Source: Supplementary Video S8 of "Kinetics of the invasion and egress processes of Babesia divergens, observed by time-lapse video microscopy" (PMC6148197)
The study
The authors film live Babesia divergens (Bd Rouen 1986 strain), a parasite that multiplies inside red blood cells, in asynchronous cultures in human A+ erythrocytes, to describe how parasites enter and leave their host cells.

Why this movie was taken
It is one of a set following erythrocytes that carry different parasite stages. Here the infected cell holds a paired pyriform, meaning two attached pear-shaped sister parasites. Red is PKH26, a lipid dye labelling the erythrocyte plasma membrane; green is MitoTracker Green, labelling parasite mitochondria (it may look yellowish over red). Both are overlaid on grey bright field in a single panel. Cells are in suspension at 37 °C and 5% CO2, untreated apart from the dyes, imaged by confocal microscope with a 63x oil objective. One frame every 0.753 s; the printed clock runs from 0 to 20.331 s. No scale bar is visible in the first and last frames.

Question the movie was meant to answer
What do the two parasites and their host erythrocyte, including its membrane and shape, do over this period, and when?

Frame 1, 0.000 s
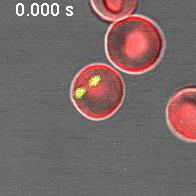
The infected erythrocyte is intact and houses two sister *Babesia divergens* parasites, the product of binary fission. *Babesia* soon loses the vacuole it enters in, so these parasites lie directly in the haemoglobin-rich cytoplasm, and essentially only the host's plasma membrane and its spectrin skeleton separate them from the medium. The host, with no nucleus or actively remodelled cytoskeleton, is passive: any rapid change in its shape would probably come from parasite movement, altered ion and water balance, or damage to the membrane and skeleton. In other work, *B. divergens* egress needs calcium and cGMP signalling, serine proteases and parasite motility, and secreted lytic factors are suspected of opening the host (PMC12872469). The movie can show whether this pair stays put or leaves, and how the host membrane responds.

For now, PKH26 traces an unbroken, smooth rim around a nearly circular host, with no visible breach or bleb. MitoTracker marks two separate foci, one per parasite, showing where their mitochondria are rather than how energised they are; one lies near the host membrane and the other deeper. The pear-shaped bodies and their junction are not resolved, so attachment rests on the staging. The uninfected-looking neighbour has a distinct central zone consistent with a biconcave disc; the infected cell's centre is less defined, perhaps from mild rounding or simply a different tilt or focus.

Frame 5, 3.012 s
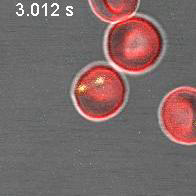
The two sister parasites stay inside an intact host, and they shift as a unit. Their mitochondria keep nearly the same spacing while the line joining them turns by roughly 10-15° relative to the first frame, gradually rather than in a jump. That fits sisters still joined, though it doesn't prove it. The turn could come from weak parasite motility, but slight rolling of a suspended host would look much the same. The PKH26-labelled membrane remains continuous and near-circular, so nothing yet suggests egress or lysis.

Both MitoTracker foci dim together, while the neighbouring erythrocyte's rim and centre also change, so focal drift, perhaps with bleaching, explains this better than mitochondrial failure; the dye mainly reports mitochondrial mass and depends little on membrane potential (PMC7289760). The infected cell's broader central zone also weakens the suggestion of rounding. A separate erythrocyte, only partly in view beyond the pair, moves a little further into the field and shows its own MitoTracker focus, so it is probably infected too.

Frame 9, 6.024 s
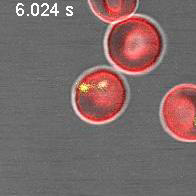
The infected erythrocyte is slowly turning and carrying its two parasites with it, which favours passive rolling over parasite motility. Both mitochondrial foci swing the same way around the host's centre, by about 15° each, and the shaded part of the host's interior shifts in the same sense, as expected if cell and contents turn together. The line between the sisters turns about another 20°, mostly after 4.5 s, with little change in their spacing. The host also slips slightly along its neighbour while staying in contact, so weak flow or thermal jostling is probably enough to drive this.

The MitoTracker signal nearest the host membrane strengthens again, which weakens bleaching as the main cause of the earlier dimming and fits mitochondria tilting through the focal plane. Faint speckles between the foci are too sparse to show a bridge between the sisters. PKH26 still outlines a closed, near-circular membrane, so there is no sign of egress.

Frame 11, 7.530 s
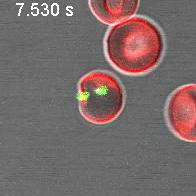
The infected erythrocyte leaves its quiet state: its membrane is deformed next to the outer parasite and then the whole cell changes shape, probably as egress begins. PKH26 first shows a local notch beside that parasite's mitochondrion at 6.777 s, just as this focus slides back about 20° along the rim, against the earlier turn, while its sister's focus hardly moves around the host. Passive rolling no longer suffices, so this is the first good sign of parasite motility. By 7.530 s that side is flattened, the outline is about 11% narrower and 5% shorter, and the host has pulled away from its neighbour. In other work, most *B. divergens* egress likewise starts with a parasite deforming the host, which then rounds up, probably because it has become permeable (PMC12872469).

PKH26 also disappears from much of the host's centre while the neighbour's pattern holds. A disc rounding toward a sphere would do this, lifting its faces out of the optical section; tilting or membrane loss are alternatives. The interior is still as dark in bright field as before, so most haemoglobin is probably still inside. Both MitoTracker foci brighten, probably from refocusing. The outer one now straddles the rim, but no parasite is clearly outside and no definite breach is resolved.

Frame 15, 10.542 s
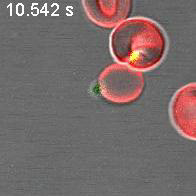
The parasites complete egress one after the other, and the second one immediately engages the neighbouring erythrocyte. The first sister is outside by 8.283 s; the second crosses the host interior, reaches the rim at 9.036 s and is out by 9.789 s, roughly 110° further round the rim. Any junction between them was therefore lost by the first exit.

The host rounds up and then becomes a ghost. By 9.036 s it is nearly circular and its mean diameter is about 15% smaller than at 6 s. Its bright-field halo is mostly gone by 8.283 s, while the interior is still dark; the interior then lightens to almost match the medium by 10.542 s, as expected when haemoglobin escapes. Rounding therefore seems to come first and most of the visible haemoglobin loss after the first exit, although earlier permeability to ions wouldn't be seen here. PKH26 still outlines a smooth ring, so the membrane opened locally, and perhaps resealed, rather than shattering.

By 10.542 s the second parasite's MitoTracker signal overlies the neighbour, whose membrane is indented and its PKH26 pattern distorted. This probably marks attachment; *B. divergens* strongly deforms an erythrocyte before entering it (PMC12872469), but entry isn't shown. The ghost moves about 0.4 erythrocyte diameters against this cell and ovalises, perhaps dragged by the parasite. The first sister stays at the ghost's edge, its dimming probably defocus.

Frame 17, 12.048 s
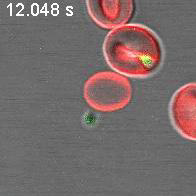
The second parasite is travelling across the neighbouring erythrocyte and strongly deforming it. Its MitoTracker focus moves inward from the rim by 11.295 s, trailing a narrow PKH26 strand back to the contact site, and by 12.048 s it lies on the other side of the cell at the end of a long PKH26-lined furrow. A motile parasite gripping the surface through its actin-myosin motor would crease the membrane this way, and an inward fold made during entry could look similar in one optical plane. The pace favours surface crawling: in other work *B. divergens* takes about 11 s from first contact to full entry, most of it spent deforming the cell at the contact site (PMC12872469), whereas here the parasite has nearly crossed the cell within about 2 s of contact. The erythrocyte becomes mildly oval and its disc pattern collapses into the furrow, although the cell may also be turning.

The first sister shifts around the ghost's edge, then separates from it, by weak motility or drift. It still has no new host. The ghost disengages from the recipient's indented rim but stays oval, which weakens my idea that dragging caused that shape. Its continuous PKH26 ring shows the emptied membrane holding together.

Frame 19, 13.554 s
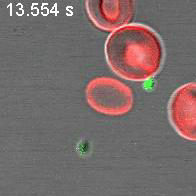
The second parasite completes its crossing of the neighbouring erythrocyte, which makes crawling over the surface much likelier than entry. Its MitoTracker focus reaches the far rim at 12.801 s and is outside the outline by 13.554 s, still touching the membrane. At the rim it is still linked to the central dimple by a taut PKH26 line, best explained as membrane creased by an adherent, motile parasite. Once it passes the edge, that line relaxes into a broad patch and the cell rounds up again, as expected of an elastic spectrin skeleton. The erythrocyte keeps its bright-field halo, so it shows no sign of lysis; brief entry and exit is possible but less likely. The parasite's brighter signal probably reflects its return to the focal plane.

The first sister moves about half an erythrocyte diameter away from the ghost, free and without a host. The ghost and nearby erythrocytes shift far less, so active motility or local flow fits better than shared drift. The ghost tilts and looks narrower, but its PKH26 ring stays continuous.

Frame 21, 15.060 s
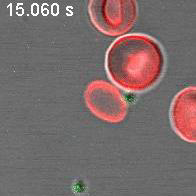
The second parasite keeps hold of the neighbouring erythrocyte without entering it, and slides about 35° around its rim, mostly after 14.307 s, until it sits wedged between this cell and the ghost. Its MitoTracker signal briefly overlaps the rim at 14.307 s but lies outside again by 15.060 s. This fits weak, reversible surface adhesion with the parasite crawling, though the erythrocyte also shifts by about a fifth of its diameter toward the ghost and may roll. The parasite could be pulling both membranes together. The ghost swings about 25° as it meets them, its PKH26 ring still closed.

The erythrocyte loses its last crease and becomes circular, with its halo intact, which supports elastic recovery without lysis.

The first sister travels about 0.7 erythrocyte diameters further from the ghost, in nearly the same direction as before. The surrounding erythrocytes again shift much less, so shared drift explains it poorly; its pace, roughly 3-4 µm/s if an erythrocyte is about 7.5 µm across, lies within the range the authors report for a free merozoite in another movie of this set, so active motility is likely, with faster local flow the alternative. Both parasites remain without a host.

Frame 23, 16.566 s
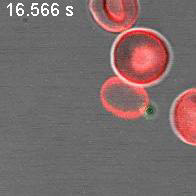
The second parasite lets go of the intact erythrocyte and transfers its hold to the emptied ghost. By 15.813 s its MitoTracker signal overlaps the ghost's PKH26 rim, which looks indented there. By 16.566 s the parasite is at the ghost's end, mostly outside, having shifted roughly 50° around the rim relative to the ghost's long axis. That fits reversible adhesion with crawling, although the ghost also turns about 20° and its membrane may roll. In other work, *B. divergens* uses glycophorins to invade; a ghost probably keeps such surface receptors, so the parasite may bind a membrane that can no longer feed it.

The ghost and parasite travel together by about a third of an erythrocyte diameter, and the ghost ends up pressed against the erythrocyte. Parasite traction or flow could do this. The ghost's ring shows no clear gap, and the erythrocyte stays round with its halo, so it appears neither lysed nor invaded.

The first sister is gone from view by 15.813 s, so its fate is unknown.

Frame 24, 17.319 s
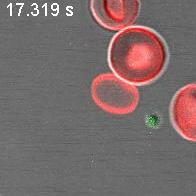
The second parasite lets go of the ghost and is now free in the medium, so its hold on that membrane was brief and reversible. Its MitoTracker signal is separated from the ghost by roughly a quarter of an erythrocyte diameter, with no PKH26 tether or coat visible, so it carries away no detectable host membrane. The parasite and ghost move apart, on paths that diverge by roughly 130°, and the nearby erythrocytes do not share the parasite's path, so common drift fits poorly; active motility, elastic recoil of the ghost or local flow could separate them. The stronger MitoTracker signal is probably refocusing.

The ghost's indented, overlapped rim is smooth again and its PKH26 ring is closed, as expected if the membrane skeleton still recoils. The ghost stays oval and pressed against the erythrocyte without the parasite, which weakens my suggestion that parasite traction held the two together; membrane adhesion or crowding may suffice. The erythrocyte remains round and haloed, with no sign of lysis or invasion.

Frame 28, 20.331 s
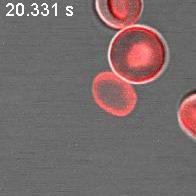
The second parasite finds a third membrane to touch, reaching by 18.825 s the rim of the erythrocyte that earlier showed its own MitoTracker focus, so this cell is probably already infected. It covers about 0.3 erythrocyte diameters before 18.072 s and roughly half that afterward, as expected if contact slows it. By 19.578 s that erythrocyte has a stretched, slanted outline and a broad dark crease, while the other cells barely move. An adherent parasite could be pulling or creasing the membrane, as it did to the first cell, but this erythrocyte already had a shaded zone in its interior before contact, so turning on its side explains part of the change and perhaps all of it. By then the free parasite is no longer seen; only a faint MitoTracker trace remains at the visible margin of the cell, which could be the arriving parasite or the resident one. The cell is partly out of view at the end, so crawling away, defocus and invasion can't be told apart.

The ghost turns by about 20° but keeps a closed PKH26 ring and its contact without either parasite, which further favours passive adhesion or crowding. The first erythrocyte stays round and haloed. Over the movie, then, egress is sequential, the host membrane outlasts loss of its contents, and completed reinvasion is not shown.

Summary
*Babesia divergens* sisters share one erythrocyte and must leave it to find new hosts; the passive host responds through its elastic membrane and skeleton. Until about 6 s the host stays near-circular and slowly turns with both parasites. PKH26 shows a notch beside the outer parasite at 6.777 s, as that parasite slides along the rim, and by 7.530 s the host has narrowed by about 11% and lost its central membrane pattern. One sister is out by 8.283 s, the second by 9.789 s at another site. The host rounds up, about 15% smaller across by 9.036 s; its bright-field halo is mostly gone by 8.283 s, and its interior lightens between then and 10.542 s, as expected from haemoglobin loss, leaving a ghost with no resolved gap. The second parasite creases the neighbouring erythrocyte from 10.542 s, crosses it and leaves its outline by 13.554 s, most likely crawling on its surface, and the cell regains a round shape by 15.060 s. This parasite then contacts the ghost (15.813-16.566 s), detaches (17.319 s) and reaches another erythrocyte (18.825 s), probably one already infected. The first sister moves away, faster than the cells around it, and is gone from view by 15.813 s.

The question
The movie answers the question partly. It clearly shows that the two parasites leave separately between 7.530 and 9.789 s, and that their host deforms, rounds up, then loses its contents while its membrane persists as an oval ghost (compare 0.000, 7.530, 9.036, 12.048 and 20.331 s). The order of events, with the notch at 6.777 s before wider deformation and most visible haemoglobin loss after the first exit, is also clear at this frame rate. It doesn't show how the membrane opens or whether it reseals. The sisters are apart by 8.283 s, but when they detached isn't known, because their junction isn't resolved. Neither parasite is seen to complete reinvasion; the final contact ends without a readable outcome.

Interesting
1. The notch precedes wider host deformation, and the sisters leave at sites roughly 110° apart. Each may make its own exit through a host that is already permeable; moderately likely. In induced egress, parasites treated with cytochalasin D still permeabilise the host but neither deform it locally nor escape (PMC12872469), so lysis and force look separable. Fast volumetric imaging with a calcium reporter and an impermeant dye in the medium would show whether leakage starts before the notch or at each exit.

2. The ghost keeps a closed-looking PKH26 ring for about 10 s after losing its contents. Small openings may reseal; the skeleton probably survives, since phalloidin staining shows permeabilised hosts intact in other work (PMC12872469). Persistence is well supported, resealing is a guess. Adding fluorescent dextrans of several sizes before or after egress would show pore size and closure time.

3. The second parasite contacts and deforms an erythrocyte, then the ghost, leaves both, and goes on to a probably infected cell. Early adhesion may be reversible and require neither an intact nor an uninfected cell; fairly confident for contact, less for specific binding. Enzymatic removal of surface glycophorins, ghosts and infected cells offered beside intact uninfected ones, and controlled flow could test receptor use, discrimination and passive collision.

